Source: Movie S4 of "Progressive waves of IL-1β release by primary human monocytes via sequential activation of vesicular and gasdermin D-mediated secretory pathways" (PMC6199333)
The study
The authors take monocytes from the blood of healthy donors and of patients with an autoinflammatory disease (CAPS), stimulate one Toll-like receptor (TLR4, with LPS) or several together (LPS, R848 for TLR7/8 and zymosan for TLR2), and compare IL-1β release and cell fate.

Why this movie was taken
It tests sequential stimulation. According to the text, cells received LPS alone for 3 h, then R848 and zymosan were added for 3 more hours. The cells are adherent primary human monocytes, not genetically modified. The view is a single grey transmitted-light panel with no fluorescent marker visible. Live imaging in the paper used a 63x lens with one image every 3 min for up to 6 h; the file has 41 frames and no printed clock, so which part of the protocol it covers, and its exact interval, are unsure. The scale bar is unlabelled; it is 5 µm in the related figure panels.

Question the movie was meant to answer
How do monocytes already exposed to LPS alone look and behave over time when further TLR agonists are added?

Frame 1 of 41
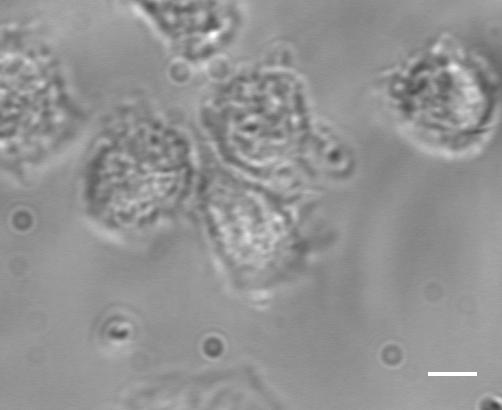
These are human blood monocytes, innate sentinels that sense microbial products and release IL-1β. LPS engages TLR4, and NF-κB signalling drives synthesis of inactive pro-IL-1β. An inflammasome, typically NLRP3, then activates caspase-1, which cleaves the cytokine and can also cut gasdermin D, whose pores let IL-1β out and may kill the cell by pyroptosis. In other work, primary human monocytes release IL-1β in response to a single TLR agonist through an alternative NLRP3 pathway without pyroptosis (PMC10639122); whether released ATP acting on P2X7 helps is disputed, and one study found the LPS response independent of it but the TLR2 response dependent on it (PMC5507675). The experiment asks whether cells already committed to the LPS response tolerate added TLR7/8 and TLR2 agonists, or are pushed into stress and death.

For now most of the monocytes look intact: they are about 10 µm across if the bar is 5 µm, with dense granular cytoplasm, defined borders and no ballooning. Two or three press together near the centre, and one extends a rounded lobe, either a protrusion or a bleb. The isolated cell is rounder and more refractile, so probably less spread. A pale, flat, angular outline at the lower edge could be a thinly spread cell or a dying one. The scattered spheres of 2–3 µm might be zymosan, platelets or debris; if zymosan, the second stimulus is already present. Transmitted light cannot reveal caspase-1 activity or IL-1β release.

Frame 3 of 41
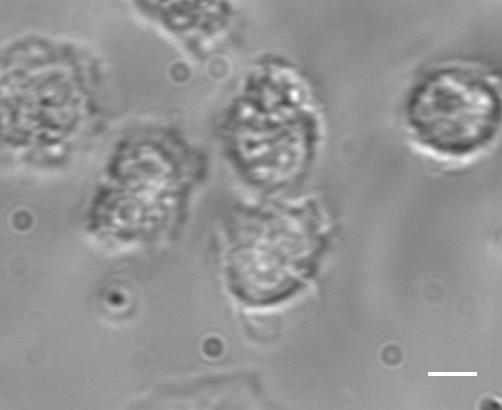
The monocytes are actively crawling and reshaping, which requires working actin, myosin and ATP, so these cells are alive and not yet pyroptotic. In the central cluster, the upper cell's side lobe rounds out, then disappears as the cell elongates, so it was probably a reversible bleb or protrusion. Its lower neighbour shifts away and carries a small, clear lobe at its far pole, while the cell beside them points toward the cluster and then draws back to a short stub. Such probing is expected of adherent, LPS-activated monocytes, but it cannot reveal which receptors are engaged.

The isolated monocyte loses its ruffles and becomes smooth, compact and refractile. It has probably withdrawn its attachments through cortical contraction; this could be temporary or early stress, but it is the opposite of lytic swelling. The pale lower-edge cell also rearranges its angular margin and inner folds slightly from frame to frame, which fits a thinly spread living cell better than a corpse. Most small spheres stay fixed and none is visibly engulfed, so their identity as zymosan remains unproven.

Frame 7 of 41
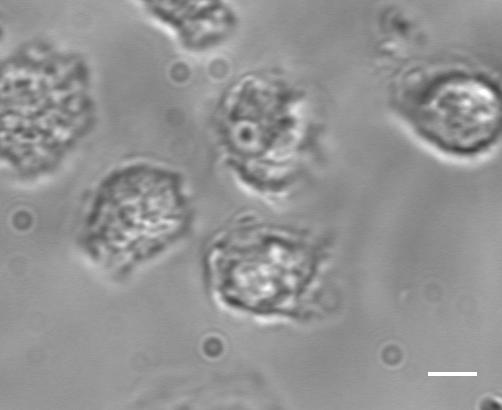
The monocytes remain motile and are remodelling their membranes, with no lytic swelling. The isolated cell reverses its rounding: small ruffles appear at its margin, then it spreads a thin, veil-like skirt around its refractile body, reaching toward loose particles nearby. Its earlier compaction was therefore temporary rather than early death, probably a cycle of myosin-driven contraction followed by actin-driven protrusion.

In the central pair, the upper cell briefly points toward its left neighbour, then a bright knob bridges the gap to the lower cell before disappearing as the two separate. This is probably a retracting tail or bleb. The upper cell also gains a round, ring-like body about 3 µm across that persists into this frame. It could be a fluid-filled macropinosome or a phagosome holding zymosan; the size fits a zymosan particle, but no capture is seen and a particle lying on the cell would look similar. Even if it is uptake, it would not show inflammasome activation.

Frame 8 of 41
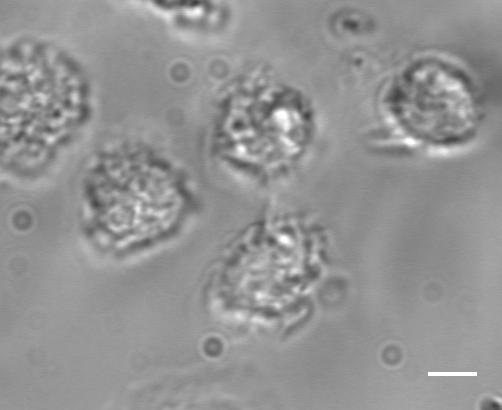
The isolated monocyte is now crawling: its body has moved about 3 µm into the area its veil occupied, leaving only a narrow rim and a fine spike at the front. This fits one step of amoeboid migration, in which actin pushes out a lamella and myosin contraction then brings the body forward, and it supports reading the earlier rounding as reversible. The loose particles nearby have shifted too, but none is visibly captured.

The central pair has drawn in its broad margins, and a faint thin strand now spans the gap between the cells. It is probably a fresh filopodium or a retraction fibre, though its cell of origin is unclear. The lower cell has a folded ruffle at its opposite edge. In the upper cell, the ring-like body is smaller and less distinct around a dark centre, perhaps a shrinking vacuole, although a focus change could look the same. No cell balloons or loses its granular contents, so there is still no sign of pyroptosis.

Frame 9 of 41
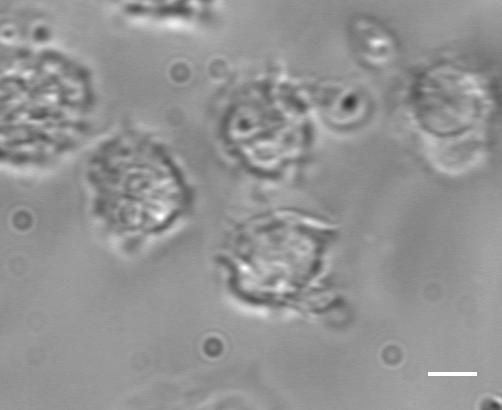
The monocytes are still remodelling their surfaces, and one may now be touching a loose particle. The upper central cell puts out a thin margin beside an oval body about 4–5 µm long with a dark centre, probably one of the two that had been drifting nearby. It could be zymosan, a platelet or a cell fragment; it remains outside the cell, so this is contact at most, not phagocytosis. The cell's own ring-like body persists around its dark centre, weakening the idea of a shrinking vacuole.

The lower cell raises long curved folds on opposite sides, probably actin-driven ruffles, and the strand to its neighbour is gone, so that link was brief.

The isolated cell withdraws its front veil and pushes a smooth lobe about 4 µm from its lower side, so its crawling direction was not sustained. The lobe holds few granules, fitting a bleb or fresh lamella. Its body looks fainter, which may be focus or early loss of contents; its compact outline argues against whole-cell lytic swelling so far.

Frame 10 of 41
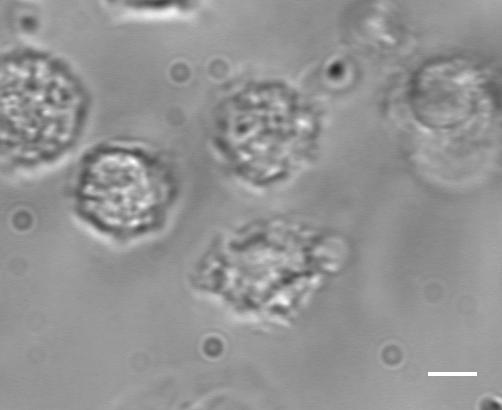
The isolated monocyte may be losing membrane integrity, the first plausible sign of lytic death here. Its smooth lobe has grown within one frame into a pale, nearly granule-free balloon about 9 µm wide reaching about 6 µm from the body, with a second faint fringe on another side. The body has become a low-contrast, smooth disc, possibly the nucleus and remaining cytoplasm. In other work, gasdermin D pores let ions and water in, lifting the membrane off a weakened cortex; a broad, thin lamella or focus shift remains possible. This weakens my earlier argument against lytic swelling; if the balloon persists without retracting, death becomes likelier.

The others remain dense and granular. The left neighbour of the central pair has rounded into a compact, sharply bordered cell, probably by cortical contraction. The lower cell has replaced its long folds with a jagged margin and a clear bleb about 4 µm wide. The upper cell keeps its dark-centred body. The oval particle has shifted about 3–4 µm, but a faint, curved strand seems to run from it to the upper cell's margin, so it may be tethered there rather than released.

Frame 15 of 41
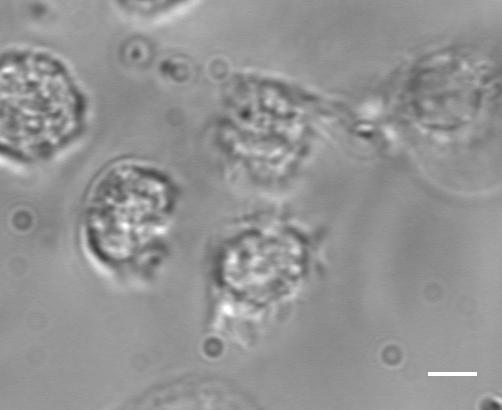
The isolated monocyte now looks more likely to be dying by lysis, and the pale lower-edge cell has probably begun the same change, while the central cells stay vigorously motile. The isolated cell's clear balloon persists through all five steps without retracting and broadens slightly, as the body loses contrast and stops ruffling. A bleb or migratory lamella would usually turn over in that time. Meanwhile the lower-edge cell's flat, angular, folded margin fades at frames 11–12, and a smooth dome over scattered granules replaces it by frames 13–15. Only its edge is in view, so contraction into a rounder cell is possible, but loss of membrane control with water entry is likelier. Pyroptosis is a good candidate for both cells, but secondary necrosis looks similar, and without a dye or caspase-1 readout the pathway is unproven.

The upper central monocyte repeatedly extends and withdraws long processes, first away from the pair and then toward the ballooned cell, where one now reaches about 6 µm. A refractile body sits at or near the tip in frames 11, 12, 13 and 15, so it could be a particle held by the cell or the process's own terminal knob. It may be sampling debris, perhaps drawn by ATP leaking from the damaged cell; no engulfment is visible. Its dark-centred body persists, favouring a stable phagosome or attached particle.

The left neighbour leaves its compact state and forms a notch with a small dark lobe, either a ruffle or a cup.

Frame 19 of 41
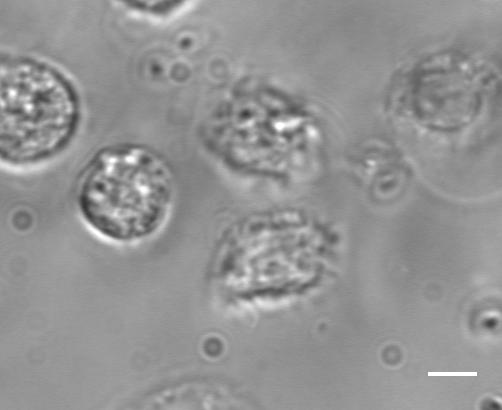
The upper central monocyte withdraws the process it had sent toward the ballooned cell, possibly bringing material back. The process turns into a beaded stalk, then shortens to a rounded tip about 3 µm wide with a bright speck, and is gone by this frame, leaving refractile spots just inside that margin. This could be particle capture, but a retracting tail folding into the cell would look the same. At least one oval particle stays uncaptured beside the balloon.

The ballooned cell keeps its clear balloon and pale, inert body, with little further swelling. Nine frames without retraction fit a dead or dying cell whose cortex no longer contracts; the cause remains unproven. The lower-edge cell's smooth dome has also stopped rearranging, apart from slight outward creep on one side, which strengthens the case for a second death.

The left neighbour rounds up within one frame, losing its notch and dark lobe, and stays smooth and compact. That argues for a transient ruffle or cup. Its dense granules make lysis unlikely, and it has recovered from rounding before. The lower cell keeps ruffling, with one brief bleb, so death is not spreading to the central cells.

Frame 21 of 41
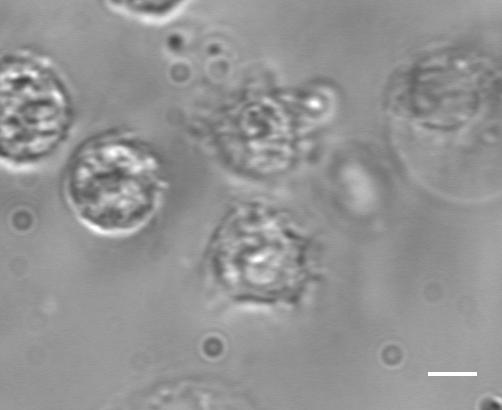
The surviving monocytes briefly contact one another and separate, showing that their cytoskeletons still respond. The left neighbour of the central pair ends its rounded phase: within one frame it forms a bright knob at its inner side, where a thin veil and small dark lobe bridge toward the pair, while the lower cell raises a strand into the same gap. One frame later the bridge is gone and the neighbour is compact again with a tiny spike. Contact is plausible; material exchange cannot be judged.

The upper cell now carries a rounded, necked lobe about 4 µm wide with a bright speck, possibly a bleb or a process holding a particle. The refractile spots left after its last retraction had faded a frame earlier, weakening the capture idea. The particles beside the balloon have disappeared, and a blurred oval body now lies nearby, so floating away is as likely as uptake. The ballooned cell is unchanged, consistent with an inert corpse, and no neighbour shows similar swelling.

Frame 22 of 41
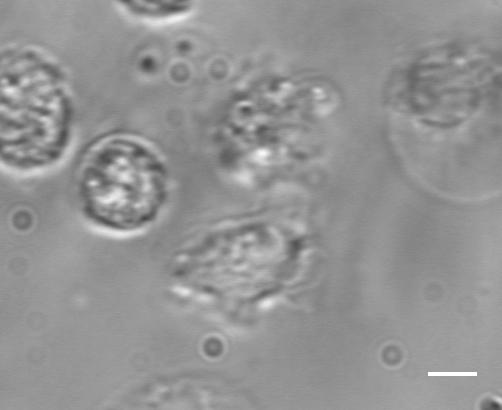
The lower central monocyte flattens and polarises within one frame, stretching from about 11 to 15 µm. It pushes a tapered end toward the left neighbour and raises a thin membrane sheet along the side facing its partner. Actin-driven protrusion with new adhesion is the likely cause. Its granules spread out and lose contrast as the cell thins; the folded edges and directional shape argue against lytic ballooning, although lost contrast alone could also signal early damage.

The upper cell broadens toward its lobe, whose neck disappears as granular cytoplasm fills its base. This favours a living protrusion or a bleb being reabsorbed over a corpse-like balloon. The bright speck breaks into several spots, so particle capture stays unproven. The dark-centred body is now smaller and harder to follow among the granules.

The left neighbour withdraws its spike and stays compact and densely granular. The blurred oval body is gone without visible engulfment, so it probably floated away. The ballooned cell remains inert.

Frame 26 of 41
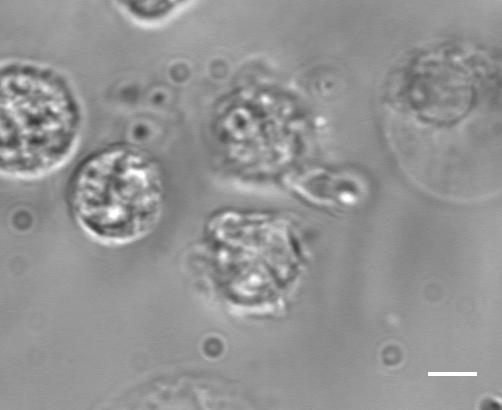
The central monocytes remain contractile and fully reversible in shape, so the lower cell's fading contrast was flattening rather than damage: it rounds, throws out a sharp spike, then compacts to about 10 µm with dense granules, ruffled folds and a pale veil on one side.

The upper cell's lobe fills with granules, narrows over one frame into a beaded process toward the ballooned cell, then withdraws as the body rounds. A spindle-shaped projection about 8 µm long, with a refractile speck at its tip, now tapers to its margin. It could be a new process holding a particle, or a retracting tail; a similar lobe lay against the lower cell a frame earlier, so its owner is unsure. The dark-centred body is clear again, so its apparent shrinkage was probably focus.

The left neighbour shifts, briefly touches the cell beyond it and separates, still granular. The ballooned cell's membrane never retracts but has crept outward by nearly 2 µm since frame 12, probably slow water entry or relaxation of a membrane no longer held by the cortex, around a rounder disc about 6–7 µm wide, probably the nucleus with residual cytoplasm. Death looks confined to this cell and the lower-edge cell.

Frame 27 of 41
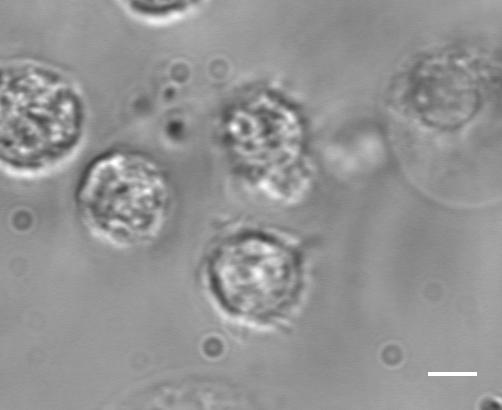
The upper central monocyte has withdrawn its spindle-shaped projection within one frame, leaving a granule-filled lobe about 5 µm wide where it joined the body. This favours the projection belonging to this cell, with cortical contraction probably drawing cytoplasm back. A blurred two-part body now lies out of focus between it and the ballooned cell. It could be the projection's tip or its particle, shed or lifted from the focal plane, or an unrelated drifting body, so capture remains unproven. The dark-centred body persists through this reshaping, which fits a stable phagosome or attached particle.

The lower monocyte loses its folded, angular outline and rounds to about 10 µm, keeping a ragged fringe of thin membrane and fine spikes. Contraction with residual ruffles or retraction fibres is likelier than lysis, because it neither swells nor loses its granules. The left neighbour gains a small, sharp corner on its outer side and stays granular. The ballooned cell shifts only slightly, without retracting its membrane, probably passively, and no further cell joins it and the lower-edge cell.

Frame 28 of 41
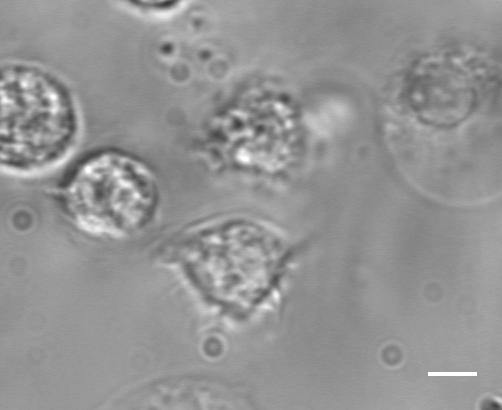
The lower central monocyte re-spreads straight after rounding up, so its compaction was one phase of a repeating cycle of contraction and protrusion. Within one frame it becomes angular, about 15 µm from tip to tip, with a tapered end toward the left neighbour, a fine spike on the opposite side and a thin membrane sheet arching toward its partner. It took nearly the same posture at frame 22, perhaps reusing adhesion sites or retraction fibres. Its granules are retained but lower in contrast, again fitting thinning rather than lysis.

The upper cell takes in its granule-filled lobe and becomes a rounder body with a small ruffled fringe. The blurred body now lies against its margin, still out of focus, so contact is possible but uptake is not shown. Its dark-centred body is hard to identify among the rearranged granules.

The left neighbour edges toward the cell beyond it, putting out a short spike on that side. The ballooned cell remains inert, and no neighbour swells like it.

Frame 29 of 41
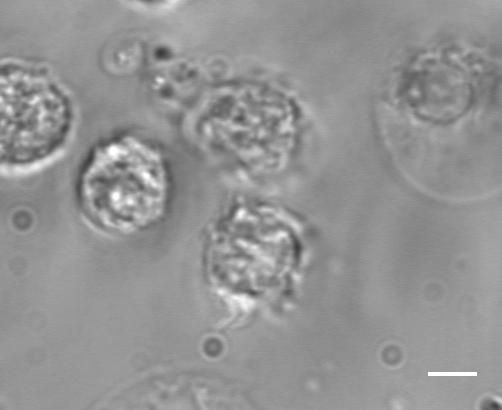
The lower central monocyte contracts again within one frame, so its angular posture was another brief spread phase. It pulls in the tip and spike, rounds to about 10 µm and regains dense granule contrast, leaving a ragged, bright tuft at the edge away from its partner, probably retraction fibres or folded membrane. The left neighbour loses its outer spike, moves about 1.5 µm away from the cell beyond it and ruffles, so it is not inert.

The upper monocyte spreads toward two newly visible granular bodies, each about 4–5 µm, and its margin now lies beside the nearer one. They could be platelets, zymosan clumps or cell fragments; sudden arrival suggests drift into focus, and no uptake is visible. The blurred body on its other side is gone.

The ballooned and pale cells shift slightly in the same direction, fitting drift rather than swelling. Several small spheres stay fixed meanwhile, so my zymosan suggestion is weaker for them: they are probably dirt in the optics.

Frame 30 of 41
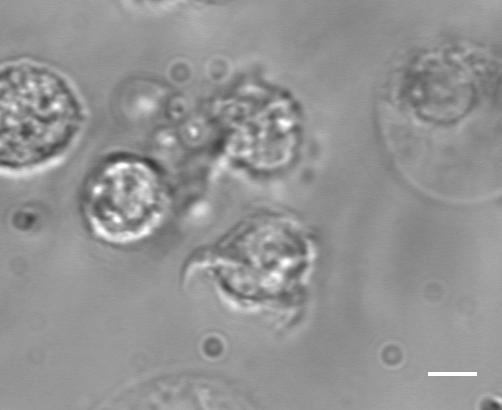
The lower central monocyte re-spreads one frame after contracting, so its actomyosin cycle continues. It replaces the ragged tuft with a curved, hook-like fold about 4 µm long toward the left neighbour, a smooth sheet facing its partner and a trailing fringe at the opposite end. This is its third similar posture (after frames 22 and 28), which strengthens the idea of reused adhesion sites.

The upper monocyte does the reverse: it pulls back from the nearby bodies and narrows from about 11 to 9 µm, leaving a bright strand in the gap, probably a retraction fibre or folded margin. Several small bodies, some with bright centres, and a pale round one now lie where it had spread. They could be drifting particles or shed vesicles; its withdrawal weakens the case for uptake.

The left neighbour loses its ruffles and rounds to about 8 µm, granules intact, while the cell beyond bulges about 1 µm toward it. The ballooned cell remains inert, so no further lysis is evident.

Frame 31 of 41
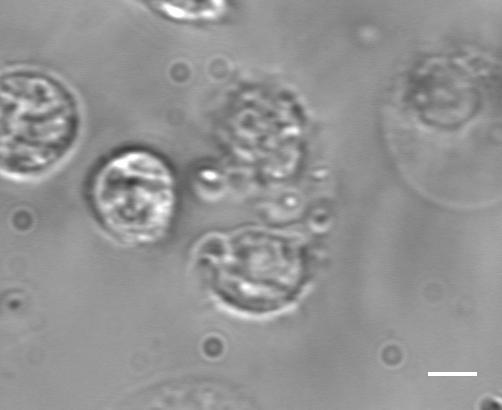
The upper central monocyte has loosened its outline within one frame: its edge is ragged and poorly defined, its granules look separate, and pale, bead-like bodies of 2–4 µm lie between it and the lower cell. It may be blebbing or shedding vesicles, a possible early sign of distress. Equally, the bodies that lay on its other side, now gone from there, may have drifted round it while it flattened. It keeps its granules, including a dark-centred ring, and has not ballooned, so lysis is not shown.

The lower monocyte pulls in its trailing fringe and rounds, while its hook-like fold curls into an arch over a clear space about 3 µm wide. This is probably an actin-driven ruffle folding back, perhaps towards macropinocytosis, but closure is not visible and a bleb could look similar.

The left neighbour rearranges its granules and shifts about 1 µm toward the pair as the cell beyond withdraws its bulge. A refractile cell is back at the upper edge, probably the one that had been there before it moved almost out of view, and the ballooned cell stays inert.

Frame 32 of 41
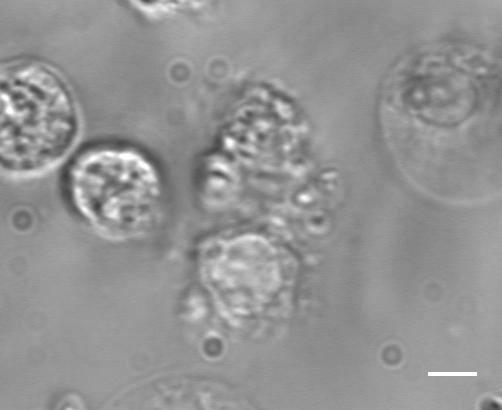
The lower central monocyte may be starting to lose membrane integrity. Within one frame its bright contracted edge goes, its granules lose contrast, and a pale, rounded region about 6–7 µm wide, probably the nucleus, stands out far more brightly than in its spread phases at frames 22 and 28; a pale bleb about 2 µm wide sits at the corner away from its partner. Diluted cytoplasm that no longer hides the nucleus would explain this, and the ballooned cell has a similar pale disc. Another spread phase is still possible, because this cell has repeatedly regained dense granules and shows no balloon. Its arch has collapsed around a smaller dark space at the same corner, which could be a macropinosome closing or a ruffle folding flat.

The upper monocyte has a better-defined, scalloped outline, and a bead that lay beside it now forms or abuts a lobe at its margin. That weakens simple vesicle shedding and favours protrusion or contact with a particle, though uptake is not shown.

The left neighbour reverses course, moving about 2 µm toward the cell beyond it, granules intact. The ballooned cell stays inert.

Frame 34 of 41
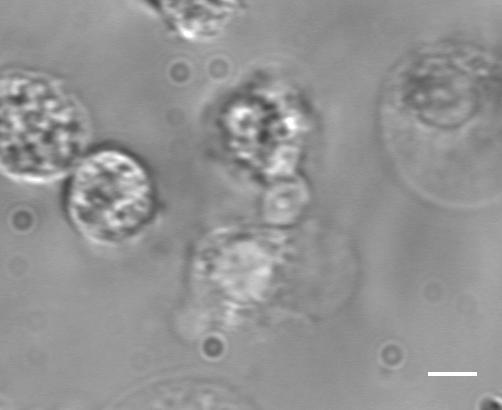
The lower central monocyte is probably now dying by lysis, the third cell here to look this way after the isolated and lower-edge cells. A faint, granule-free fringe appears on the side facing the ballooned cell at frame 33. By this frame it is a smooth balloon about 7 µm wide, with a smaller pale lobe at the opposite corner, while the cell body loses its sharp edge and granule contrast around a pale centre, probably the nucleus. The loss of contrast at frame 32 was therefore probably early permeabilisation, coming one or two frames before the balloon. Water entry through gasdermin D pores would fit, but secondary necrosis or a broad lamella is possible until the balloon proves irreversible.

The upper monocyte contracts into a dense, granular body with a faint surrounding veil. A ring-like body about 4 µm wide bridges it to the dying cell, either a bleb or an attached particle. The left neighbour deforms against the cell beyond it, then rounds within one frame with its granules intact, so its cortex still works. The first ballooned cell stays inert.

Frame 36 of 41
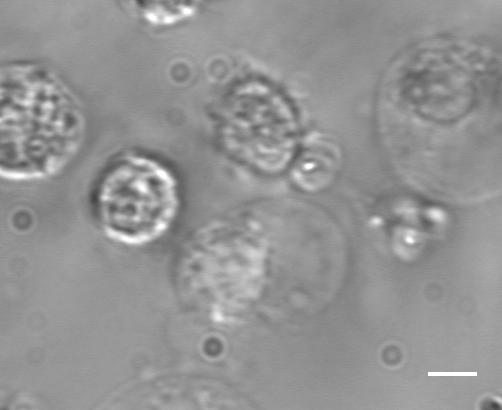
The lower central monocyte now looks more likely to be dying by lysis, because its balloon persists and grows instead of retracting. Over two frames the clear membrane rounds into a smooth dome about 13 µm tall, while a pale disc, probably the nucleus, stands out at frame 35 before blurring among the remaining granules. The smaller lobe at the opposite corner fades into a faint outline. Continued water entry past a failed cortex would explain this, and the first ballooned cell looks similar; gasdermin D pores remain unproven.

The upper monocyte stays compact and granular, with a ragged fringe. The ring-like bridge to the dying cell is gone by frame 35, so it was not a stable attachment. Speckled bodies appear on one side of the upper cell, then on the other, where a 4–5 µm vesicle-like one now abuts it. They could be drifting debris, zymosan or shed vesicles; no uptake is visible.

The left neighbour detaches from the cell beyond it and shifts nearly 3 µm toward the pair, still dense and sharply bordered, so death remains selective.

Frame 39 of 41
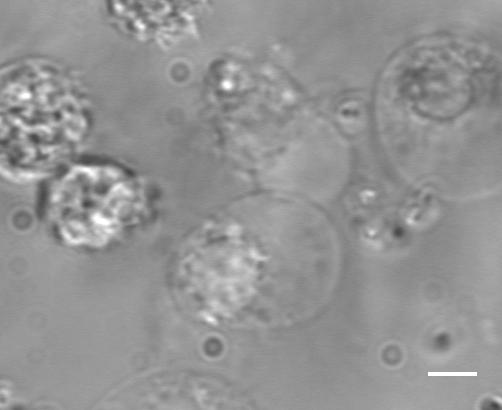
The upper central monocyte has probably begun lytic death, the fourth cell here to look this way if the lower-edge cell is counted, and it goes from contracted to ballooned within two frames. At frame 37 its dense body pales around a smooth disc, probably the nucleus, with a faint fringe. By frame 38 a clear balloon about 9 µm wide bulges toward the lower dying cell, and it persists here. Sudden water entry through a leaky membrane would explain this, with pyroptosis likely but unproven. The vesicle-like body beside it separates toward the first ballooned cell, which again argues against uptake.

The lower cell's balloon has held its far edge since frame 36 without retracting, while its membrane begins to lift off around the granular remnant too, so its death now looks irreversible. My "selective" reading needs softening: both cells of the central pair have now gone within a few frames of each other, through shared stimulation or perhaps signals between neighbours.

The left neighbour elongates, rounds, then moves about 3 µm to press against the cell beyond it, ruffling at its far edge. Its granules and contractility persist despite its closeness to the dying cells.

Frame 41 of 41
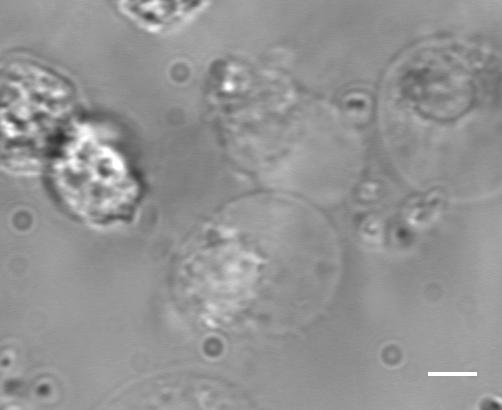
The upper central monocyte is still swelling, which supports lytic death: its balloon widens by about 1.5 µm over two frames without retracting, its edge fades, and its granular remnant stays in place. Water is probably still entering through a leaky membrane no longer restrained by the cortex. The lower cell's balloon holds its size, and the first shifts only slightly, as expected of corpses. The lower-edge cell keeps the smooth, unmoving dome that replaced its angular, changing margin at frames 11–15, so it probably died during filming, soon after the isolated cell.

The left neighbour still controls its cortex: it keeps a small spike for one frame, then elongates and wedges against the cell beyond it, granules intact. That cell reshapes too; its thin clear rim could be a lamella or early swelling. The cell at the upper edge compacts.

Monocytes here thus stay motile until they balloon abruptly and at different times. Without an LPS-only comparison or a caspase-1 readout, this movie cannot assign those deaths to the added agonists or prove pyroptosis.

